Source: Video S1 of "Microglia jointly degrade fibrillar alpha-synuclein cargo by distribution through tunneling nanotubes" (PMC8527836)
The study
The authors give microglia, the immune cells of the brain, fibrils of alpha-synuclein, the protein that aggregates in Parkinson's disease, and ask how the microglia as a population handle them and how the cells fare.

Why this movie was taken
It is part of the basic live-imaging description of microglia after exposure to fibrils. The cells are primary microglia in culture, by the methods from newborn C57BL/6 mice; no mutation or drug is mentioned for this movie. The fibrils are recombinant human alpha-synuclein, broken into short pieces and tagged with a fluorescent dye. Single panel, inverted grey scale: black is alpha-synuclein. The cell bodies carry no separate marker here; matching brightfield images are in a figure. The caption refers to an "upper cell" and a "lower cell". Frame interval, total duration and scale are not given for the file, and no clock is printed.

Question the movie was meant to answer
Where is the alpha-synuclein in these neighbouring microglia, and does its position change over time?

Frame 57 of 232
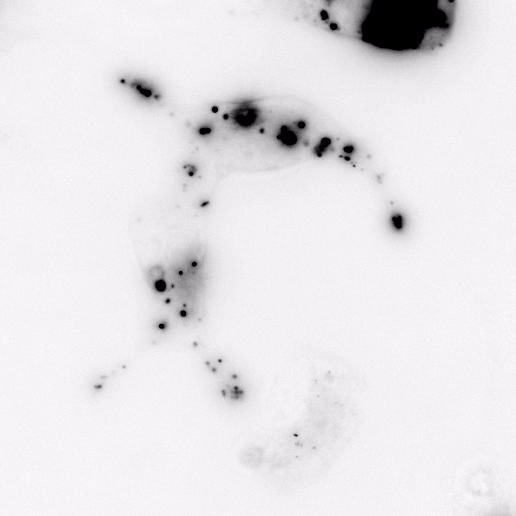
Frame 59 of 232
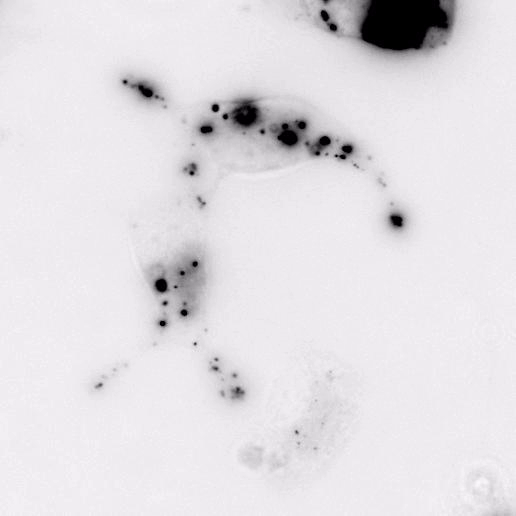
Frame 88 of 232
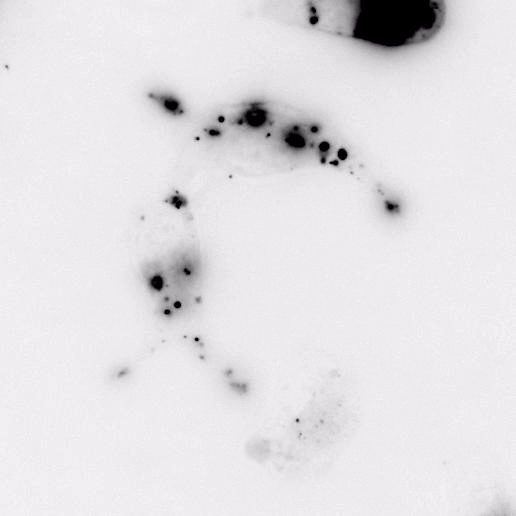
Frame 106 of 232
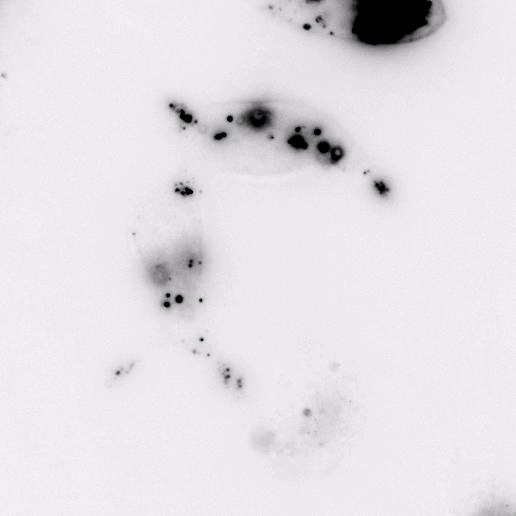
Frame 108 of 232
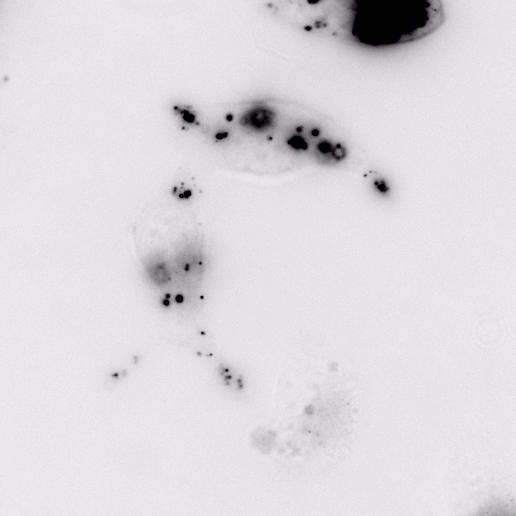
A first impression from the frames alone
Two cargo groups converge from opposite sides through a chain of puncta spanning the gap. At frame 67 an upper group near the upper cell and a lower row near the lower cell are separate. At frame 73 puncta form a nearly continuous file from the upper cell toward the lower one, and by frames 86-88 there is one compact cluster. Opposed movement toward a meeting point at a junction is not explained by simple bodyward transport in either cell. It could reflect motor traffic in a shared bridge, two overlapping processes, or gathering at a contact site. This is the best window in which a handover could have occurred.

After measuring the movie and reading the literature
Two cargo groups gather between neighbouring microglia
In one recording, two groups of fibril-filled spots in the narrow neck between two microglia moved toward each other, slipped past in side-by-side lanes and then packed into one clump at the lower cell's tip, with only one dim spot seen entering from the upper cell; which cell the spots belonged to cannot be told.

Each of two microglia holds fluorescent alpha-synuclein in discrete spots, and a narrow neck lies between them. The reader reported two groups of spots converging through a chain into one cluster at frames 67-88. This is one event in one cell pair, and without a membrane label nobody can say from this movie which cell owns the spots.

The opposed movement is real. While vesicles in both cell bodies stay within 4 pixels vertically, the upper group slides about 16 pixels toward the lower cell and the lower group runs about 36 pixels the other way. The meeting is not what stills suggest. In all seven measured frames from 76 to 82 the lower group lies above the upper one and 10-17 pixels to its right; both then pack into one clump by frame 86. Part of the sideways swing runs in step with an upper-cell vesicle. The 'chain' at frame 73 is these groups plus a few dim spots, two of which have not joined by frame 86.

Was this a handover? In frames 60-88 one dim spot enters from above and none returns, in a strip that leaves out the right-hand arm; the same test finds several crossings in frames 19-45. An earlier exchange is more plausible at frames 22-27, when a blob beside the upper cell disappears as the upper group brightens.

The simplest account, inferred, is a lower-cell process that shortens while small vesicles shuttle both ways inside it. Most of the clump then stays with the lower cell, though some spots leave upward near frame 120. Four of four other processes shorten, and in one of them, with no partner cell body in view, spots also gathered at the tip, unsteadily. Small phagosomes in macrophages move both ways at about 30 nm/s, close to the lower group's 27 nm/s on an inferred clock. Against this account, the upper group began within the upper cell's haze, which suits a shared bridge or overlapping processes.

The source paper plots this moment: Fig. 2H at 24:00 and 28:30 min matches about frames 73 and 86. It reads slow transfer from upper to lower cell and, in passages found, does not mention the counter-moving group. Opposed traffic in one nanotube is known between neuronal and microglial lines. None of three other movies repeats the event, and two cannot test it.

What is left is a modest caution: part of the cluster read as transferred first ran outward from the lower cell's side. Labelling one cell's cargo would decide.

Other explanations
1) Shared open bridge with traffic both ways, cargo handed over (about 23%). For: a neck spans the cells in brightfield, A starts in the upper cell's haze and ends with the lower cell, and the authors read transfer. Against: in f60-88 one dim spot enters and none leaves in the tested strip; a larger handover would fit f22-60 better.
2) Two overlapping processes, groups meeting first in projection (about 18%). For: B passes A 10-17 px to the right, two arms are visible in Fig. 2H, and B swings with the upper cell. Against: the groups later pack and mostly travel together for about 90 frames.
3) Active gathering at a contact site (about 3%). Against: B overshoots A; a clump also formed in 1 free process.
4) Drift, focus or gain artefact (under 1%). Against: references stay within 4 px in y while the groups move 16 and 36 px in opposite directions.

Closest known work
Nearest, PMC5719076 (opened, passages): in macrophages 1 um phagosomes move both ways and 3 um ones go steadily inward, at about 30 nm/s. Same: two-way motion, similar speed. Differs: beads within single cells, not fibril cargo in a neck between cells. PMC8527836 (source, opened): same movie, read as one-way transfer. PMC10195781 (opened, passages): alpha-syn and mitochondria move opposite ways along one nanotube between neuronal and microglial lines; different cell pair and second cargo. PMC12002979 (opened, passages): neuron-microglia nanotube protocol; no converging groups in passages read. PMC11011538 (abstract only): bidirectional mitochondria in B-cell nanotubes. Left as new: one observed case of two alpha-syn groups passing each other between two microglia and then packing together.

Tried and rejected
Drift, duplicate frames, gain jumps and saturation as causes of the vertical motion. A continuous chain reaching both cells: gaps up to 24 px remain and its spots are dim. A sizeable handover in f60-88: one dim entry in the tested strip; the right-hand arm was not tested. Net signal gain: inconclusive, gain and focus vary. Cell outlines from averaged background: haze is continuous between the cells and does not assign ownership.

